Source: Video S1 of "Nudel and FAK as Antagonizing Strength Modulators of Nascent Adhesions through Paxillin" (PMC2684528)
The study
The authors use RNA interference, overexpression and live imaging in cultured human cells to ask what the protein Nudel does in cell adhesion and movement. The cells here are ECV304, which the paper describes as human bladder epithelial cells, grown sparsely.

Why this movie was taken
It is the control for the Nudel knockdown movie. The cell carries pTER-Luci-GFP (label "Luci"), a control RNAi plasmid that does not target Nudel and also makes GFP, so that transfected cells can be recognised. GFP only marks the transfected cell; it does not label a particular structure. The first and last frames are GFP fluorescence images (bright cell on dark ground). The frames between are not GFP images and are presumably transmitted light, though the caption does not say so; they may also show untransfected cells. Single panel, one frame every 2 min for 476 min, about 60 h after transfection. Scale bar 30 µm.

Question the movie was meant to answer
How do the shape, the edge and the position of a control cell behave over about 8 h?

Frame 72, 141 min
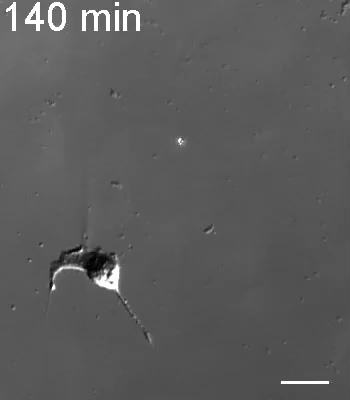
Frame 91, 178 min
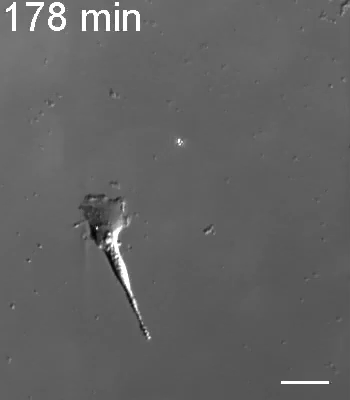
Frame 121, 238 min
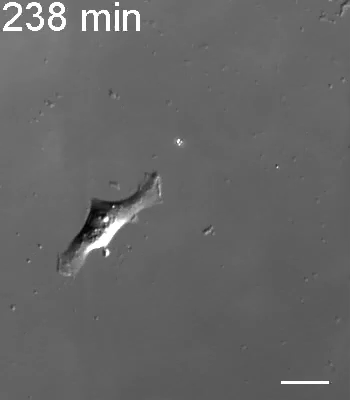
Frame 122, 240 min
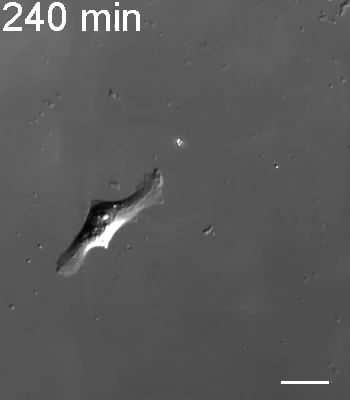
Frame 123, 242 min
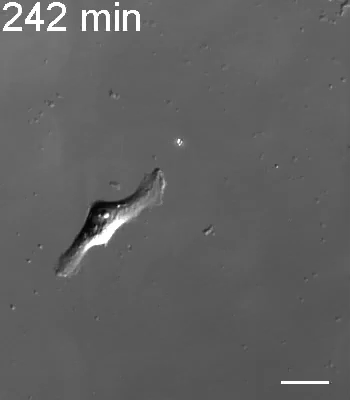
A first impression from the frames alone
The single front stalls and splits where it meets fixed debris. Seen: the fan advances toward a fixed, few-micrometre-long speck. Its middle reaches the speck at about 176-202 min and gains only a few micrometres, while both sides keep extending. By 216 min the stalled stretch is a smooth concave edge beside the speck, and the two lamellae are diverging. The notes treated this split as a spontaneous shift of actin assembly. Inference: the obstacle, or a patch of different adhesiveness, may have locally stopped protrusion and triggered the split. This is one event, and the front also lobed at about 382-394 min with no such speck evident there, so coincidence is possible.

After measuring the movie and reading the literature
Front slows broadly before touching the speck
In one cell and one event, a crawling front slowed across its whole width and began a second lobe a few minutes before reaching a speck of debris, so contact with the speck is unlikely to be why the front split.

What could not be tested comes first. There is one encounter with a tethered speck, in one cell, with no actin or Rac reporter and no view of the substrate coating. The cause of the split is therefore inferred, and nothing here says how often specks split fronts.

The control cell crawls toward a speck of debris, stops beside it, and later becomes bipolar with a smooth concave edge next to it. The first reader suspected that the speck stopped the middle of the front while both sides continued. The pixels do not show that sequence.

With two-segment fits at two detection thresholds, the part facing the speck slows from 1.06-1.34 to 0.30-0.41 µm/min at frames 88-90.5, while still 6-9 µm away. The parts further left, with no speck ahead, stop at frames 91.5-94, when the gap at the speck is still about 2.5-5 µm. Near touch comes at about frame 96 and visible mechanical contact at frame 100. A right lobe with a notch is already visible at frames 92-94, the left front is the first to withdraw, and the second lamella grows from the lower-left flank. This meets the reader's own refutation criterion.

Two results go against me. The part facing the speck was the first to begin slowing, though at a distance. A stricter threshold changes the order of slowing, but it loses the faint edge after frame 96. Thin processes touching the speck earlier would also be invisible.

Fronts also split without debris: three episodes counted, two in this movie (frames 30-58 and 192-194) and one in an untransfected cell of Video S6. Two of two loose particles were met without a split, but loose particles are imperfect controls for a fixed one. Other movies were sampled, not read frame by frame.

Contact left a small trace: the speck moved about 0.5-0.6 µm toward the cell during frames 100-105 and recoiled by frame 107, while a control speck stayed within 0.25 px. Rearward pull on objects at the lamellipodial edge is known. Whether the speck held the edge back as neighbours withdrew is untested.

I favour an ordinary change of protrusion sites near the speck (about 75%), with an invisible less adhesive area as the main alternative (about 13%) and the speck itself at about 7%. Figures 1 and S1 and the passages read do not report the event. Obstacle-induced front splitting is already documented in neutrophil-like cells in channels. Interest is low.

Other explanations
(1) The speck blocked protrusion and triggered the split (about 7%). For: the edge ends at the speck, contact is real, and the speck sector is the first to begin slowing. Against: that slowing starts 6-9 µm away, speck-free sectors stop before contact, and the lobe precedes contact. 2 of 2 loose particles were met without a split, but loose particles are imperfect controls.
(2) A wider, invisible less adhesive area ending near y=190 (about 13%). For: x=84-116 stop at nearly the same y, at a distance from the speck. Against: the right side later passes that line (x=140-148 reach y 172-180 by frames 110-116). Substrate chemistry is not visible, so untested.
(3) The speck briefly pinned the edge and delayed its withdrawal (about 20%; can coexist with the main explanation). For: withdrawal reached x=116 last among x=84-116 and the speck was tugged and recoiled. Against: a plain left-to-right sweep gives the same order, and the speck was released at frame 107, before x=116 withdrew.
(4) Imaging artefact (about 3%): drift was corrected, no duplicate frames.

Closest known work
Nearest: PMC10150694 (opened, passages). Neutrophil-like HL60 cells touching an obstacle in bifurcating microchannels split their front into two competing fronts. Same: the obstacle-split idea. Differs: confinement, fixed walls, chemoattractant, many events; here an open surface, with slowing and lobe before contact. Nothing is left as new in the claimed effect.
PMC5299216 (opened, passages): beads attached at the lamellipodial edge of Swiss 3T3 fibroblasts move rearward with actin flow. Same: rearward motion after edge contact. Differs: free coated beads, optical trap, seconds timescale. What is left is a single small tug and recoil of a tethered speck.
PMC7380942 (abstract only): Rac1/Rho oscillations drive front protrusion and retraction; no debris.
PMC5599526 (abstract only): T cells climbing 5 µm ramps turn; engineered topography.

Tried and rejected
The first front segmentation picked up the lower background and scale bar and was discarded; the replacement outlines follow the visible edge. A check's printed output was empty, so values were re-read in a check. Speck displacement by intensity centroid was replaced by template matching with a control speck. A breakpoint test at three thresholds overturned my earlier statement that the left side slowed first; threshold 18 gave a different order and an unreliable edge after frame 96. A search for fibroblast reorientation by branching did not return the paper sought, so none is cited.

